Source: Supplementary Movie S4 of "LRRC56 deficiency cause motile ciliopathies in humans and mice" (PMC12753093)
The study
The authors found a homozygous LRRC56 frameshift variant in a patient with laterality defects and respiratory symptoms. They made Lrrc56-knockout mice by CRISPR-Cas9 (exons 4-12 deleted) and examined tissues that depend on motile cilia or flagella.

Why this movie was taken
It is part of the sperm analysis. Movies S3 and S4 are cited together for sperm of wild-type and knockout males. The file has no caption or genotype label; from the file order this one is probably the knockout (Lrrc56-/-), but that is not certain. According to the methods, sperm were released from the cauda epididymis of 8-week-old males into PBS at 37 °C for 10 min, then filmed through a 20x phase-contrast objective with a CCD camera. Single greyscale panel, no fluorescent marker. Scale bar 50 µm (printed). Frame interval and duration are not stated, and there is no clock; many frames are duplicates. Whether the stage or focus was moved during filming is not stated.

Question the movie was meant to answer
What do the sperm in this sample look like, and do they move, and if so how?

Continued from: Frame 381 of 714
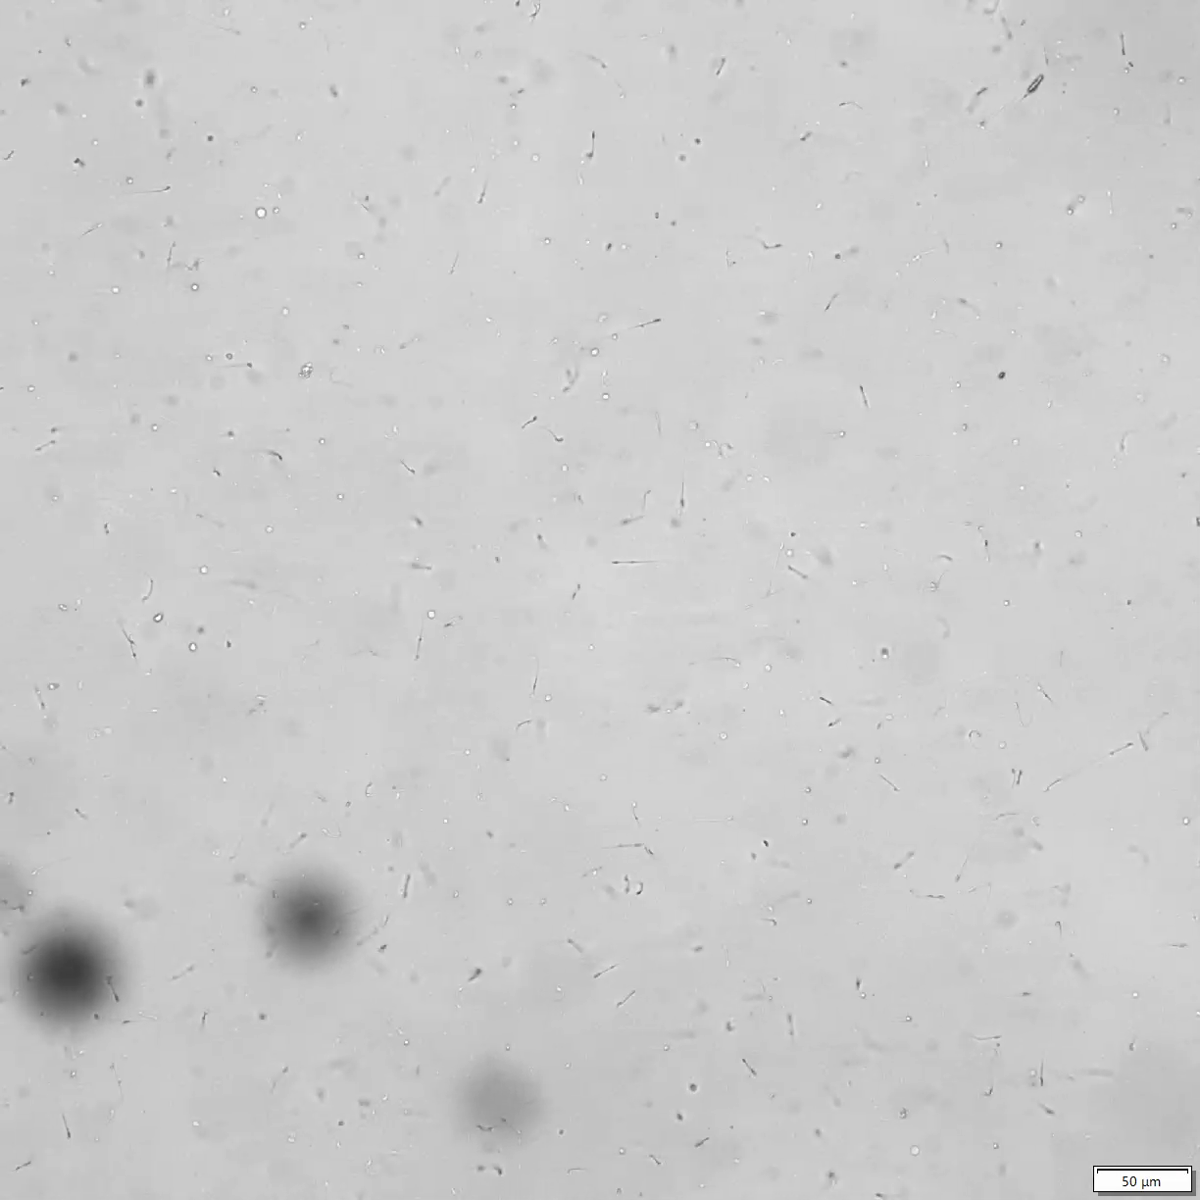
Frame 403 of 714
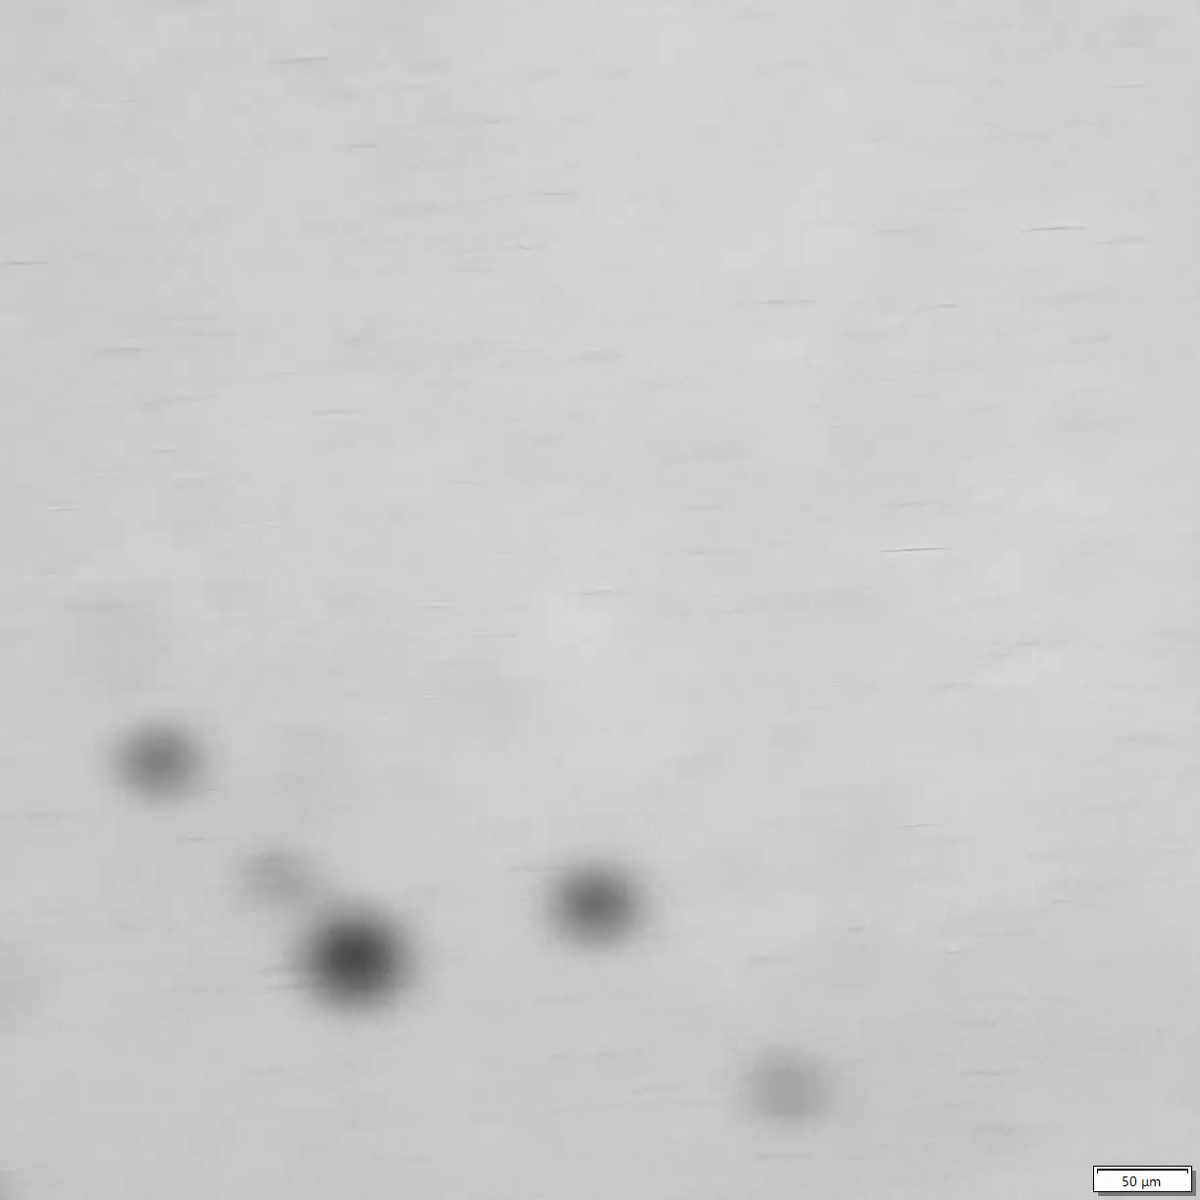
Many of these sperm hold their place and posture during the short rest before the stage moves again, but roughly one in six to one in five does not: 16-20% of about 80 distinct cells lose their pose within ten frames, against 3-4% of the small bright bodies. Beside the darkest of the large blurred shadows, a dark sperm lies level, then tips, and is steep and farther from the shadow soon after, while an upright cell and a long-tailed cell near it do not stir. Beside it a pale sperm also turns from level to steep. Higher up, near some round bodies that stay put, a faint sperm sharpens into a thin, nearly horizontal line and then into a curve. Turning of single cells among still ones fits flagella that are beating, freely or while tethered.

The large shadows, probably out-of-focus debris or bubbles in the preparation, then all move about 150 µm together, confirming another stage shift. The sperm are smeared into parallel streaks, so beating cannot be judged and their faintness is not cell loss.

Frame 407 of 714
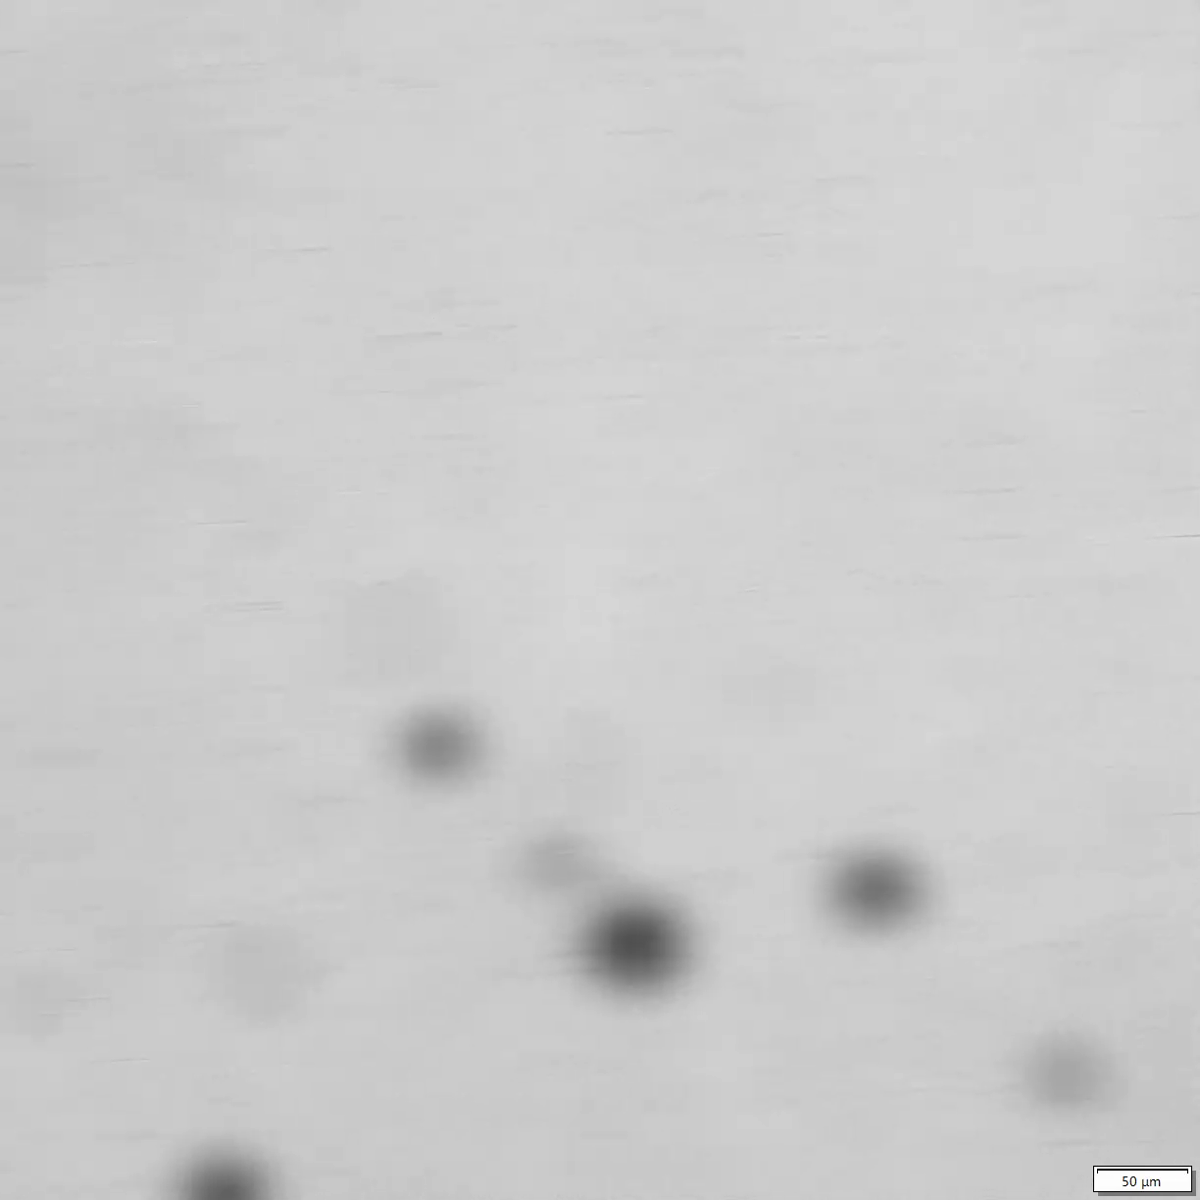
All of these sperm are being carried by the stage, with no swimming that can be separated from its movement. The large out-of-focus shadows travel another 150 µm or so and keep their spacing. Several smeared sperm move by nearly the same vector, including a pronounced streak that was well above and beyond the right-hand shadows. Objects at clearly different depths moving together fits a stage shift better than fluid flow, which would probably have carried them at different speeds.

This says almost nothing about motility, because the interval covers just four frames of unknown duration. Even an active swimmer might advance only a few micrometres relative to its neighbours, and the smear would hide that along with any flagellar bending. The streaks' shared direction comes from the shift, not from aligned or rigid tails.

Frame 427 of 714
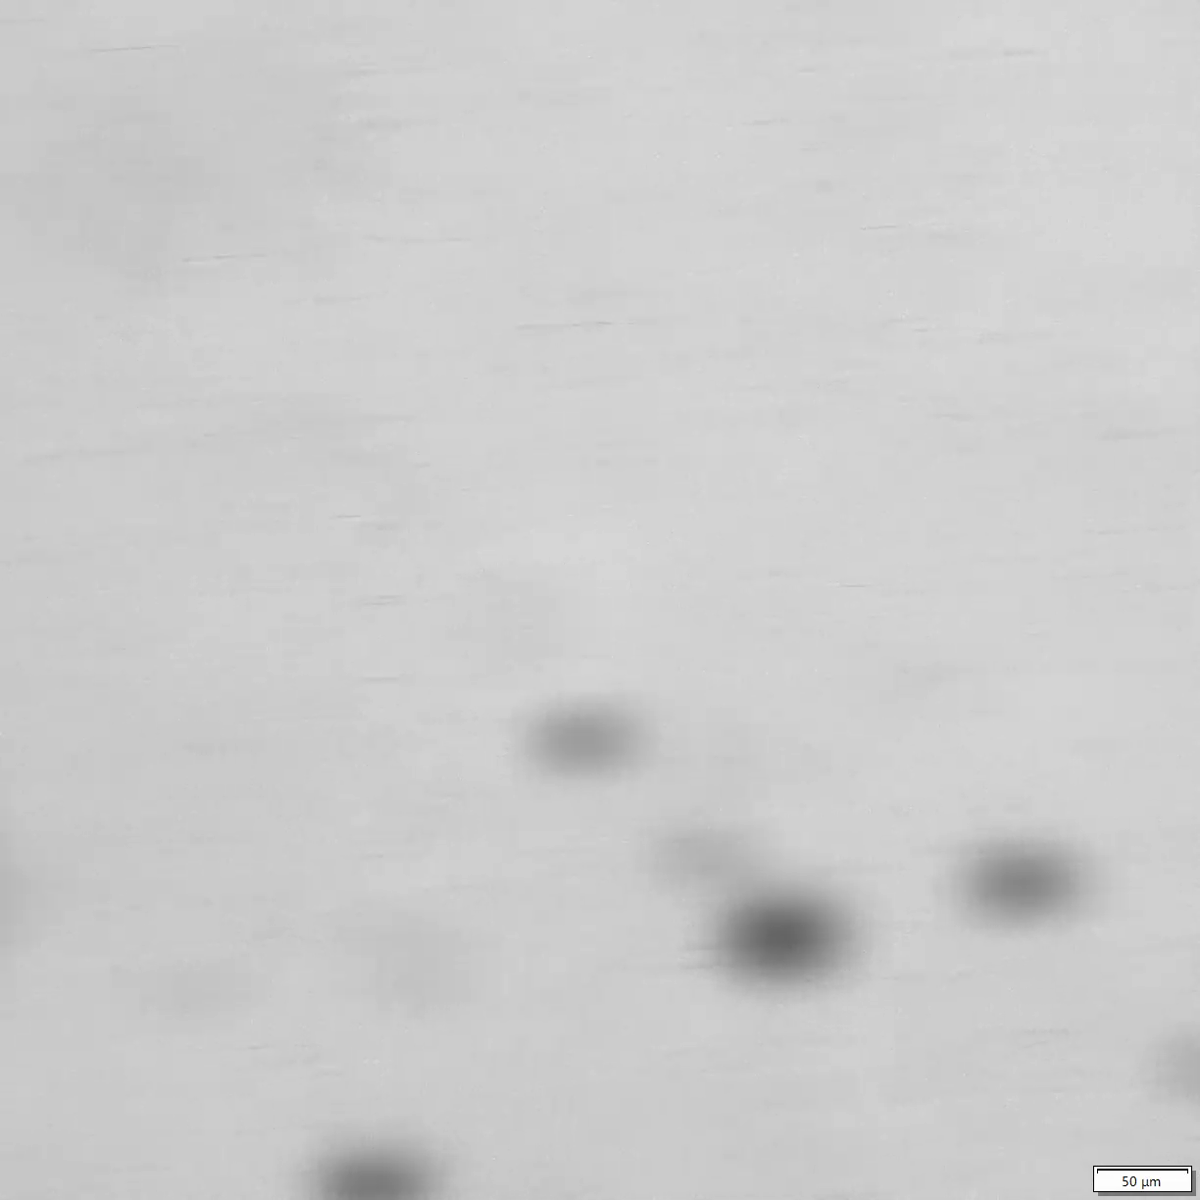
Many of these sperm neither swim nor visibly bend during a rest long enough to compare several views, but others clearly do. Around the two darkest shadows, the dark upright cell, the kinked cell farther above and the short cells at the shadow margins keep their place and angle beside fixed round bodies. Their axonemes are probably producing no propagating wave, or the cells are held to the glass.

Away from the shadows, one dark sperm travels about 17 µm in eight frames, bending as it goes from a short hook to an open curve. Nearby, a slender sperm swings round a small bright body, slanted, curled, hooked below it and then stretched away, as a flagellum does when part of its cell is stuck. A third cell turns and comes into focus beside a round body that stays put. About 11-12% of the distinct cells lose their pose here, close to the 5-10% of bright bodies, so these individual cells are stronger evidence than the count.

Many sperm are sharp together while the shadows stay blurred, so they probably lie in one layer, perhaps settled on glass. Sinking passive cells would do this, but motile sperm also gather at surfaces. The stage then carries everything about 60 µm, hiding any beating.

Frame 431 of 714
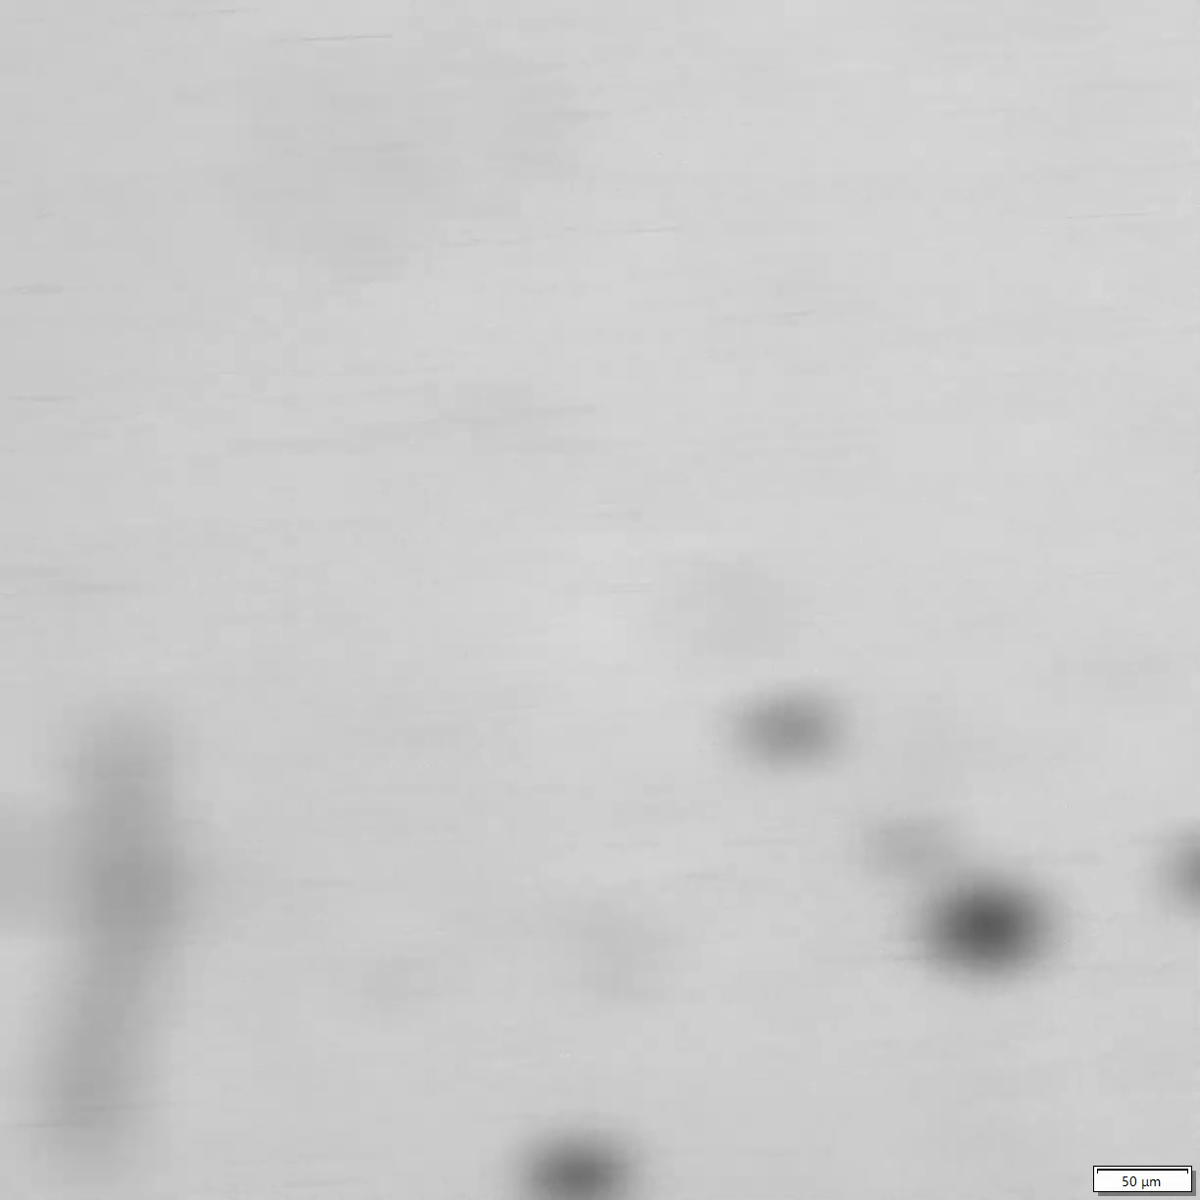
The stage is still carrying these sperm, and none can be seen swimming independently. At least three smeared sperm in the upper half keep their spacing as they move about 110 µm by nearly the same vector as the out-of-focus shadows. Any progress of their own is too small to detect over these few frames, so this is not evidence for or against propulsion. The smear also hides flagellar waveform, so dynein-driven bending cannot be judged and the cells' faintness is not loss.

A much larger, elongated shadow, about 250 µm long, has been brought into view on the side opposite the round ones. It is far too broad for a single sperm, so it is probably out-of-focus debris, a fibre or perhaps a strand of epididymal material; clumped sperm cannot be excluded because no heads or tails resolve within it.

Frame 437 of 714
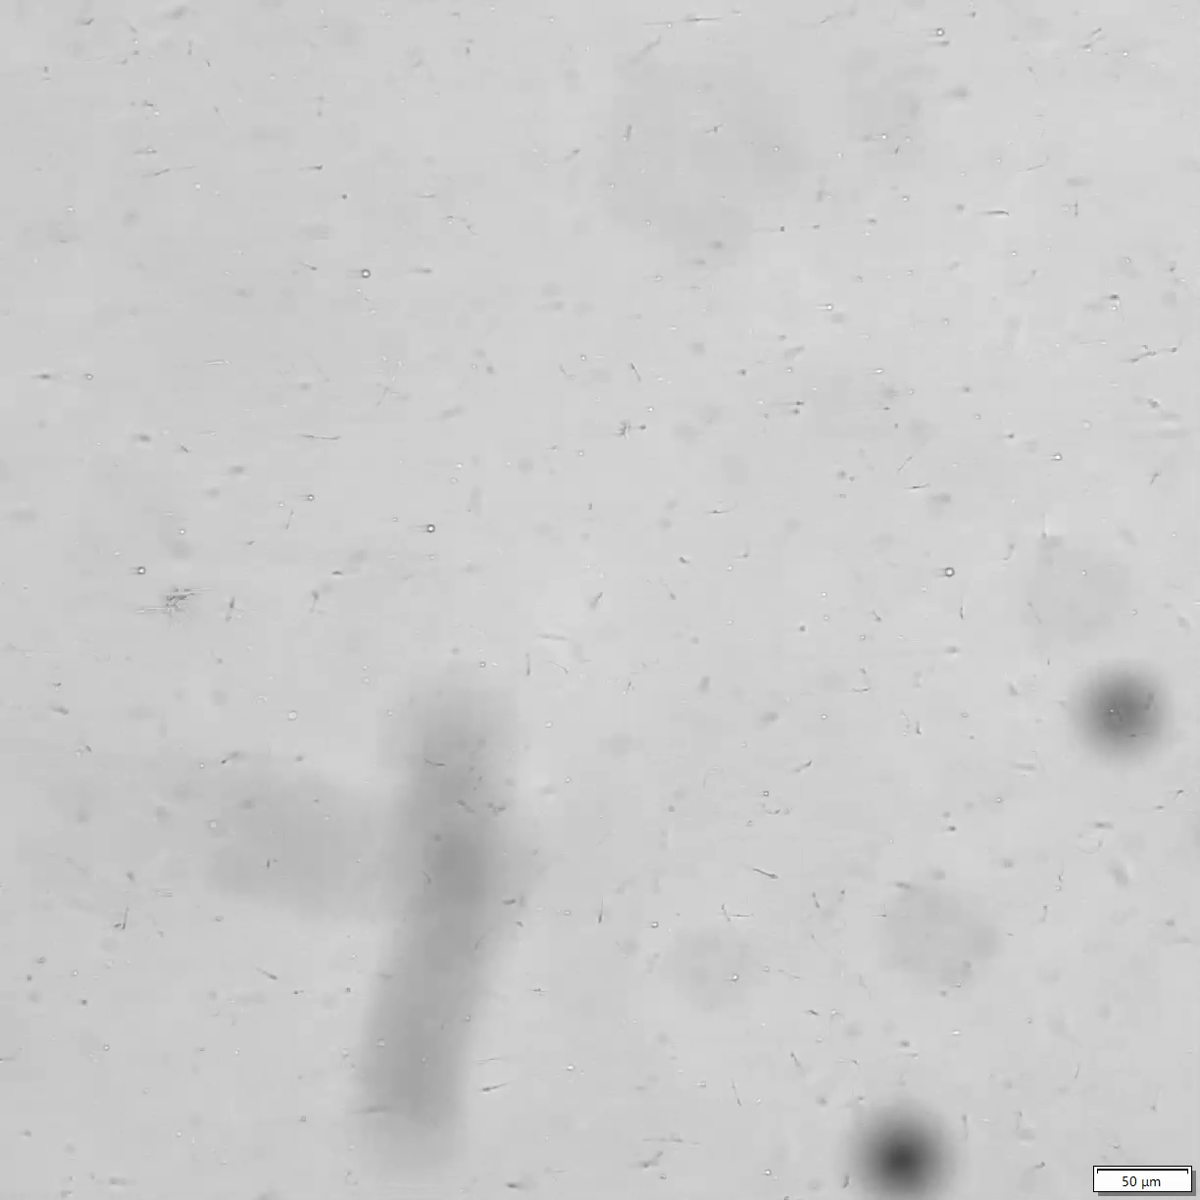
The sperm have again been carried by the stage, and now that the field has settled they look whole and scattered at many angles, so the smear had hidden them rather than removed them. The out-of-focus shadows all moved about 180 µm together, confirming a stage shift. Around the darker shadows, a slanted sperm, an angular one and their round neighbours keep the same place and shape between the last views, but so brief a rest cannot show whether their flagella beat.

The distinct part of many cells here spans only about 10-25 µm. In normal mouse sperm, the head and mitochondrial midpiece together measure about 30 µm, so the thinner principal piece is probably either too faint to see or missing; this view cannot decide.

A small tuft with fine projections may be a few entangled sperm. The elongated shadow has a side arm and lies at another depth from the sharp sperm seen across it, which favours a fibre or debris.

